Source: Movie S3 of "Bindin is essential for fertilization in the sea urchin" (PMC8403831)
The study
The authors inject Cas9 mRNA and guide RNAs against the bindin gene into freshly fertilized eggs of the sea urchin Hemicentrotus pulcherrimus, raise the animals to adults, and test their gametes. Bindin is a protein of the sperm acrosome.

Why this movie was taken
It is one of four movies (S1-S4) cited together where the paper describes mixing bindin knockout sperm with eggs. The file has no descriptive caption and no label in the frames, so it is unsure whether the sperm here are bindin knockout or wild-type controls; the eggs are probably wild type, as in the matching figure. It is a single transmitted-light view through a microscope, with no fluorescent marker; the large round objects are eggs and the small dots are probably sperm. The paper scores fertilization by whether a fertilization envelope forms around the egg. There are 301 frames; no clock, frame interval, time after mixing or scale bar is given.

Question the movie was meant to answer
How do the sperm behave around the eggs, and do the eggs show any visible response?

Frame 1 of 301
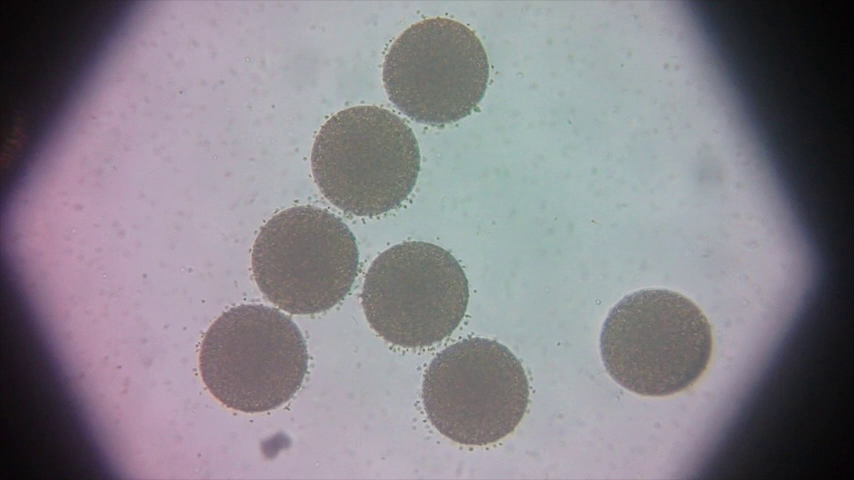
Seven sea urchin eggs, dense with yolk and opaque in transmitted light, are surrounded by small dots that are probably sperm. Each egg normally carries a transparent jelly coat outside a thin vitelline layer that lies tight against its plasma membrane. In sea urchins generally, jelly components trigger the sperm's acrosome reaction, which exposes bindin on the newly extended acrosomal process. Bindin then attaches the sperm to receptors on the vitelline layer and is thought to help the membranes fuse. Fusion sets off a calcium wave, cortical granules discharge, and within about a minute the vitelline layer lifts and hardens into a fertilization envelope. The experiment asks whether sperm without bindin can still achieve this; the genotype here is unknown.

At this moment sperm have already reached the eggs, but no egg shows a clear sign of activation. Dots crowd the rims of the six clustered eggs, some against the surface and others slightly off it, perhaps held in the jelly, while the isolated egg has few visible. No separated envelope with a clear perivitelline space surrounds any egg. One still image cannot distinguish bound sperm from sperm merely swimming or trapped nearby, nor unfertilized eggs from eggs about to respond.

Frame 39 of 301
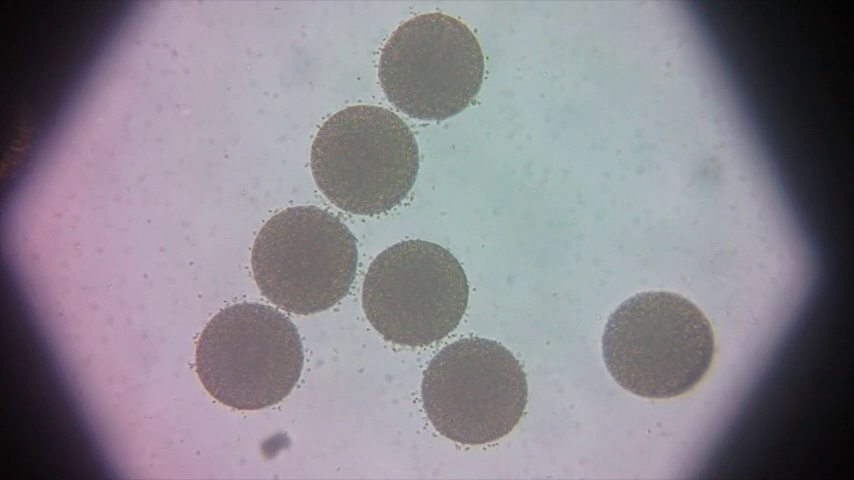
The sperm now separate into two groups by what they do: free ones swim quickly through the water, mostly as blurred dots, while those at the rims of the clustered eggs stay put. Swimmers cover roughly a twentieth of an egg diameter per frame, some along curved paths, so the population is motile. The rim sperm keep fixed positions on their egg, so they are held there. At the middle egg one slides along the rim and then stops. Such retention does not by itself show bindin-mediated attachment, because jelly can hold sperm too.

No egg shows a visible response: the yolk-filled surfaces stay smooth and no fertilization envelope lifts. In another sea urchin, sperm swim at about 240 µm per second (PMC3628882). If these do much the same, the eggs are about 0.1 mm wide and playback is real time, this interval lasts only a second or two, far less than an envelope needs to form. So its absence cannot yet be called failed fertilization.

The top and leftmost eggs swing slightly around their neighbours, mostly late in the interval, with their narrow gaps almost unchanged. Beating flagella could push them, but the isolated egg, without such a fringe, also shifts slightly, so gentle fluid flow remains possible.

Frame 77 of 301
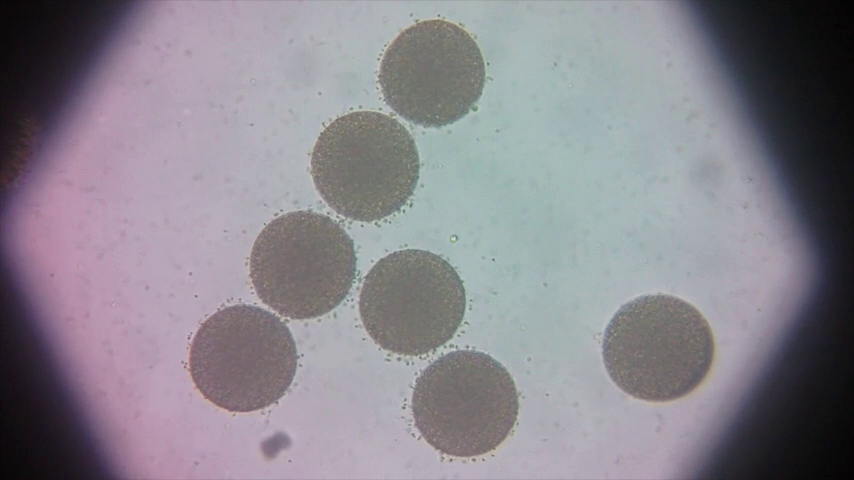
The sperm stay fixed to the eggs as the eggs move, but no egg visibly activates. The lowest egg in the cluster shifts most, mainly in the second half of the interval, and its fringe travels with it. Many individual sperm keep the same place on their egg throughout, so they are held rather than circling it; jelly trapping and bindin-dependent attachment both remain possible. The layer also turns over: one sperm slides along the middle egg's rim and stops, while several leave the egg beside it.

The egg and its neighbour stay closely spaced, so the pair pivots rather than separates. Most eggs, including the isolated one, shift broadly the same way, so gentle flow probably contributes, although the leftmost egg also edges away to the side. Unequal sperm pushing could add to the differences.

A small round body emerges at the middle egg's edge and then separates from it. It is probably loose material that had lain behind the rim, not a polar body, since sea urchin eggs normally finish meiosis before spawning. Still no envelope lifts from any egg, despite persistent sperm contact or near-contact.

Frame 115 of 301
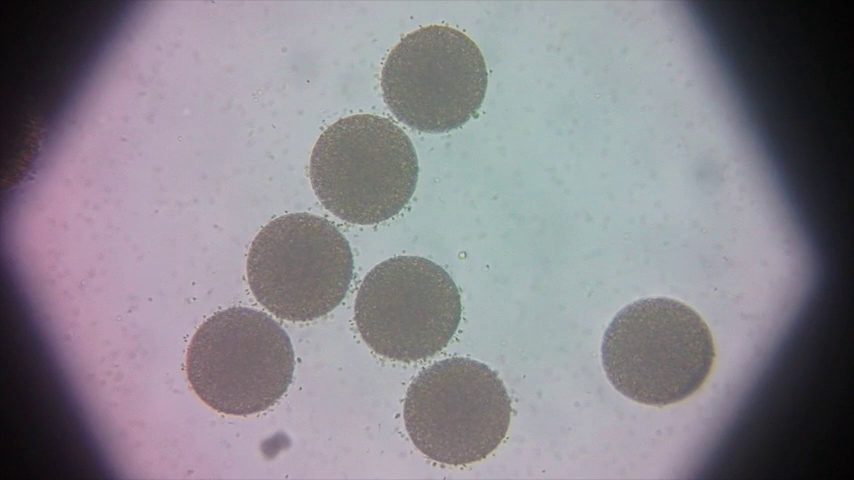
The eggs still show no activation while sperm remain held around them. Many single sperm can be followed at the same spot on the egg surface right through the interval, so the fringe persists because individuals stay put, not merely because leavers are replaced. They sit close to the surface, nearly all within about a tenth of an egg diameter. That places them near the vitelline layer but does not tell firm attachment from trapping in jelly. No vitelline layer lifts to open a perivitelline space, so there is no visible sign of the cortical granule discharge that would follow productive fusion.

All seven eggs continue to edge in broadly the same direction, and the lowest egg again moves most, with its upper neighbour following. The loose body moves more than twice as far as the middle egg, passing around it at a distance of about a quarter of an egg diameter. Its independent path makes it less likely to be part of an egg and shows that the fluid moves locally. Unequal sperm pushing or contact with the glass may explain why the eggs travel different distances, but neither can be resolved here.

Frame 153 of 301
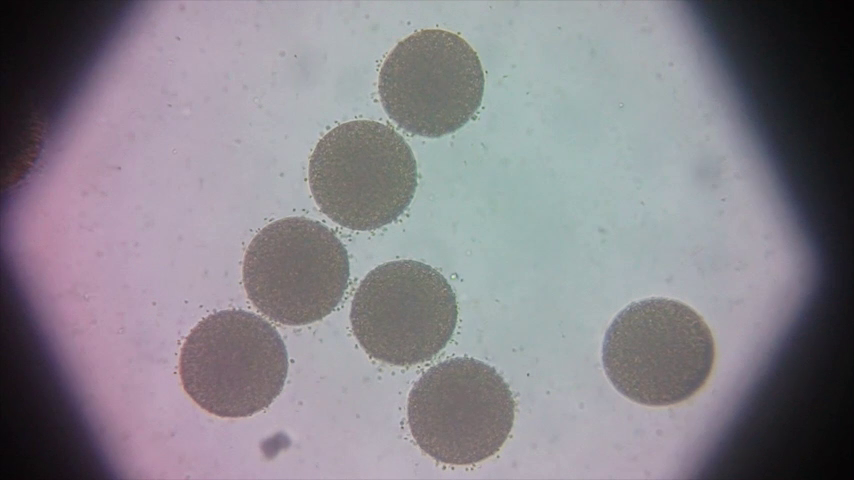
The eggs still show no visible activation, with no fertilization envelope lifting from any of them. The sperm fringe persists, and many of its members keep their places. A dark dot just off the leftmost egg keeps its small gap as that egg moves, as expected if it is held there rather than fused, although it may be a sperm clump or debris. At the second egg one sperm slides along the rim and settles again, so some held sperm are still motile or only weakly attached.

The shared motion breaks down. The leftmost and lowest eggs move apart, each swinging around its neighbour at nearly constant spacing, while the isolated egg, which lacks a sperm fringe, barely moves. Uniform flow alone would not produce this. It makes a contribution from beating sperm more plausible, but local currents or uneven contact between jelly coats and glass could also do it. The loose body turns back sideways and closes on the middle egg's rim, travelling about four times as far as the egg itself, so local fluid motion remains likely.

Sperm retention alone still does not reveal whether bindin is present.

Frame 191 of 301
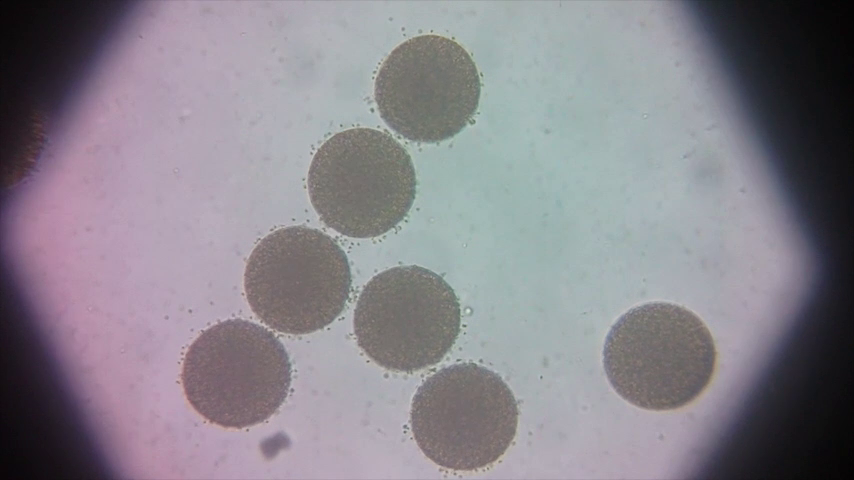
The eggs remain unactivated by visible criteria: sperm still fringe the six clustered eggs, but no vitelline layer lifts from any surface. Sperm are still being caught. Late in the interval one comes along the second egg's rim and stops, so the missing response is not for want of motile sperm reaching the surface.

The clustered eggs share a drift, and the isolated egg, which lacks a sperm fringe, moves the same way by about two-thirds as much as its nearest clustered neighbours. The loose body swings past the middle egg's rim and ends several times farther along the same way. Gentle flow can account for much of this movement, while the small differences in travel leave room for sperm beating or drag on the glass.

Neighbouring eggs keep nearly constant narrow gaps, with sperm lying in several of them, so jelly coats probably keep the surfaces apart and link the cluster. Sea urchin jelly is typically thick compared with these gaps, which are under a tenth of an egg diameter, so here it may be compressed or partly lost. The held sperm form an equally thin layer and could therefore reach the vitelline layer, but contact alone still would not show bindin-dependent binding or fusion.

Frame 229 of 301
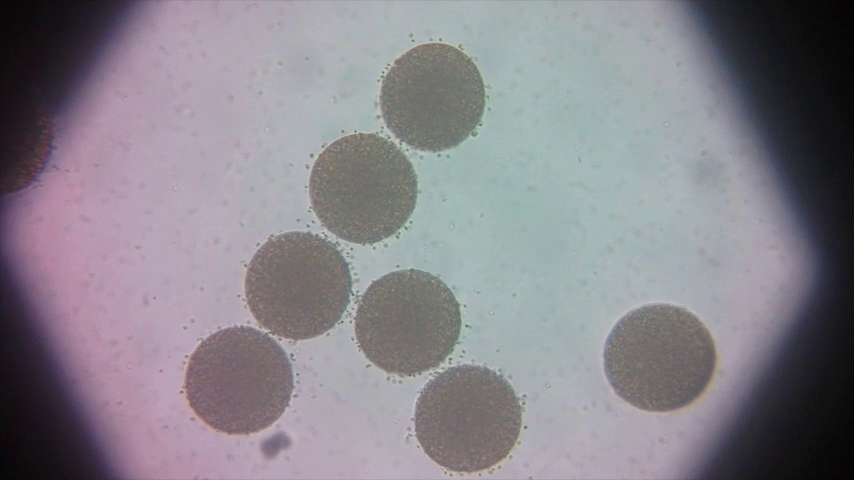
The eggs still do not visibly activate: sperm continue to line the rims of the clustered eggs, but no vitelline layer rises to open a perivitelline space. Recruitment to the fringe continues, as one sperm slides a long way around the egg left of the middle one, then stops and holds its place. Nothing suggests that any sperm has fused and triggered cortical granule discharge.

The clustered eggs drift broadly together, and the top egg travels farthest, mostly early, pivoting around its neighbour at an almost unchanged gap. Its sperm fringe and a small round body on its rim travel with it, as expected if jelly or surface contact holds them. The loose body beside the middle egg drifts onto the rim in the first half of the interval and slips out of sight behind it, while the sperm held next to it stay where they are. A current that moves the body but not these sperm shows that they are anchored to the egg or its coat.

The isolated egg, which has no sperm fringe, barely moves. Sperm beating may therefore add to the cluster's motion, but uneven flow or adhesion to the glass could produce the same difference. None of this reveals the sperm genotype.

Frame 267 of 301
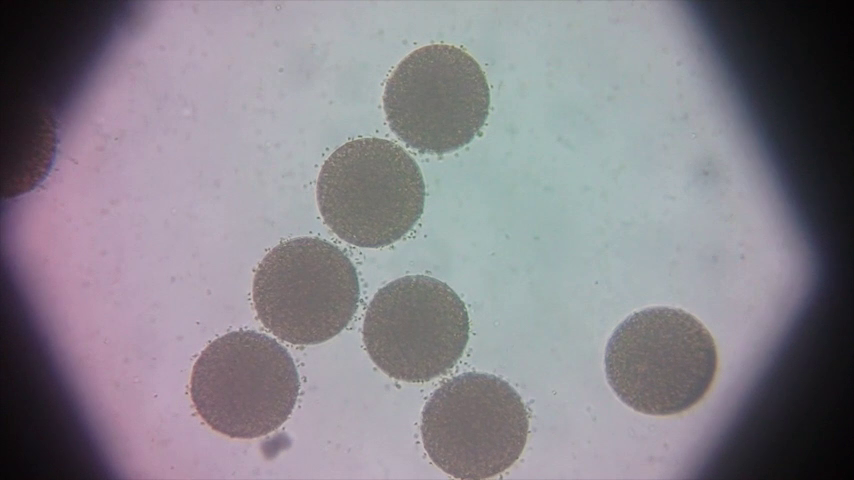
The eggs show no visible activation: sperm still fringe the clustered eggs, but no vitelline layer lifts into a fertilization envelope. Single sperm can again be followed at fixed places on the moving eggs, as expected if jelly or surface contact holds them, though the nature of each attachment is not visible.

The clustered eggs move little at first, then drift together in the second half of the interval. This shared onset favours a fluid current over independent sperm pushing each egg. The top egg moves least in the cluster and pivots around its neighbour at a nearly constant gap, so jelly contact probably couples the pair.

The isolated egg again moves less, perhaps because it adheres to the glass or sits in slower flow. Its rim is somewhat softer in focus, but that amount of blur would still leave many held sperm visible, so this egg probably does hold far fewer. Its jelly or surface may differ, or sperm may simply not have collected there.

The missing response fits failed binding or fusion, but does not identify either step or the sperm genotype.

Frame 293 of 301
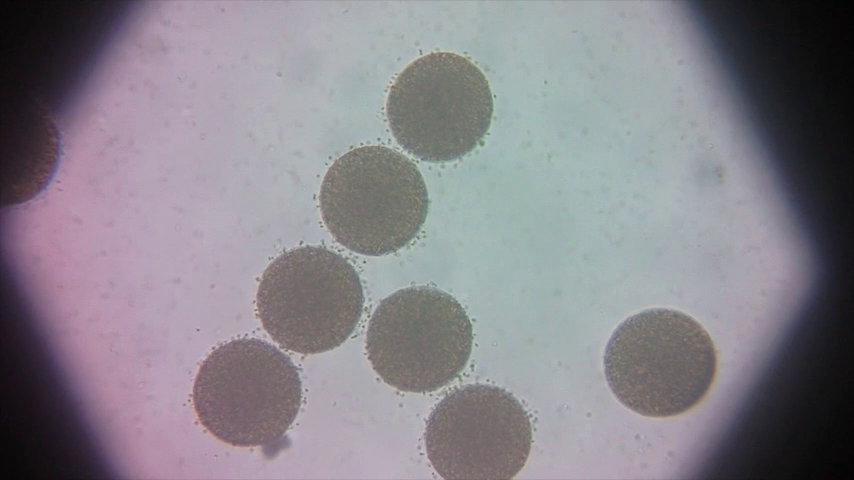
The eggs remain unactivated by visible criteria almost to the end of the movie: sperm still fringe the cluster, but no vitelline layer lifts off as a fertilization envelope. The sperm keep their places on the moving eggs, so jelly or surface contact still holds many of them, while others swim freely between.

The clustered eggs drift together by similar amounts, the lowest slightly farther, and keep their narrow gaps. An egg partly visible at the field edge, well apart from the cluster, moves the same way by about as much. A shared current explains this better than sperm pushing or jelly links alone. A dark clump stays in place while the lower-left egg moves farther over its edge, so the eggs are moving rather than the whole view. The isolated egg barely moves, perhaps because it adheres to the glass.

Motile sperm are thus held at the egg surface without a visible egg response. Bindin-less sperm could produce this by failing to bind or fuse; immotile sperm can be ruled out, but unresponsive eggs or too short a recording could too.

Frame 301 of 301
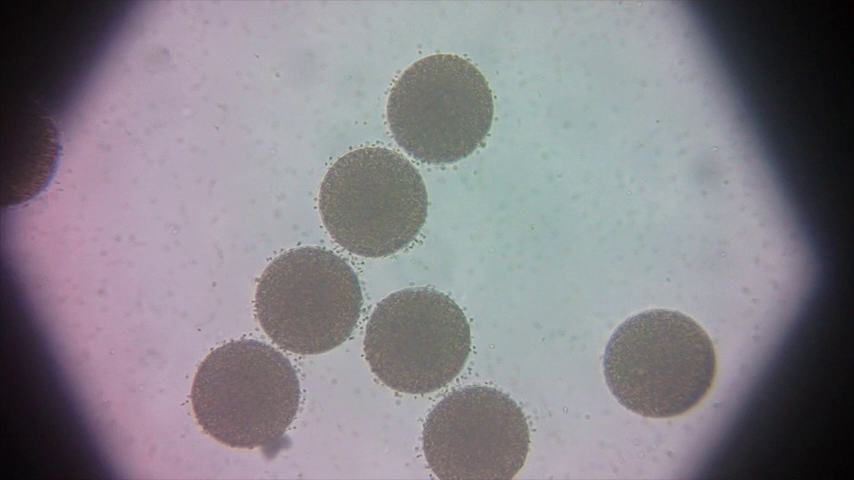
The movie ends with the eggs still unactivated by visible criteria and their sperm fringes intact. The clustered eggs creep only slightly further in their shared drift, and no vitelline layer lifts from any complete egg.

The lasting fringe fits the missing envelope. In normal sea urchin fertilization, a protease released at cortical granule discharge detaches sperm from the vitelline layer and prevents more from binding (PMC9563080). Here some sperm have kept the same place on an egg since the start, as expected if no cortical granules have discharged, although jelly could also hold sperm without true binding. A companion movie at the same magnification shows the contrast: its eggs already stand inside wide envelopes, with free sperm around them and no such fringe.

The block probably lies between sperm arrival and egg activation. Bindin-null sperm of this species swim normally and can undergo the acrosome reaction but never activate eggs (PMC8566474), which fits. That study also reports that they do not bind, so if these are bindin-null, the retention here is probably by jelly or another weak hold. The recording probably lasts only about ten seconds, too short to show failure by itself, and unresponsive eggs are not excluded.

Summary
In normal sea urchin fertilization, egg jelly triggers the acrosome reaction, exposed bindin attaches the sperm to the vitelline layer, and fusion starts a calcium wave. Cortical granules then discharge, lifting the fertilization envelope and shedding surplus sperm. In this movie the eggs show only the stage before that response. Many sperm swim freely, covering about a twentieth of an egg diameter per frame. Others are held in a thin layer at the rims of the six clustered eggs from frame 1 to frame 301. Some keep the same spot throughout, while others slide along the rim and stop, or leave. No envelope rises. The clustered eggs drift slowly the same way overall, by roughly a third to just under half an egg diameter, first edging to one side and then, after about frame 153, to the other. The isolated egg moves about half as far, and an egg at the field edge comes gradually further into view. An uneven current best explains the drift; sperm beating may add to it. The block, if real, probably lies between sperm arrival and egg activation.

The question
The movie answers partly. Sperm are motile and reach the eggs, and many stay held close to the surface. Nearly all the held ones lie within about a tenth of an egg diameter, with none of the dense fringe farther out. No complete egg shows a raised envelope. In a companion movie at the same magnification every egg already has a wide envelope and no such fringe, so an envelope would have been obvious here. If sperm swim at about 240 µm per second, as in another sea urchin (PMC3628882), the eggs are about 0.1 mm wide and playback is real time, the recording lasts only about ten seconds. Alone it therefore cannot show lasting failure, and the time after mixing is unknown. Published bindin-null sperm of this species swim normally, can undergo the acrosome reaction and never activate eggs (PMC8566474), so loss of bindin fits. The genotype is unlabelled, and the movie does not show whether these sperm acrosome-reacted, bound or fused.

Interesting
First, many sperm stay at fixed spots on eggs that do not activate, although bindin-null sperm are reported not to bind (PMC8566474). Sticky inner jelly, or adhesion without bindin, might hold them if these are bindin-null. I am confident of the retention, unsure of the cause. Washing the eggs, or repeating with dejellied eggs, would separate trapping from attachment.

Second, the eggs travel without much turning: surface texture on all seven rotates by less than about ten degrees. Beating sperm attached to eggs often spin them, so weak or balanced thrust is possible, as is restraint by jelly, neighbours or glass, or simply the short recording. I am fairly sure of the lack of turning. A longer recording with and without immobilized sperm would test it.

Third, the isolated egg has almost no held sperm, though free sperm swim nearby. Its slightly softer focus would not hide a fringe like its neighbours', so the difference is probably real. Altered or missing jelly, or a surface that does not hold sperm, could explain it. Ink exclusion to outline the jelly and DNA-stained sperm would test this.

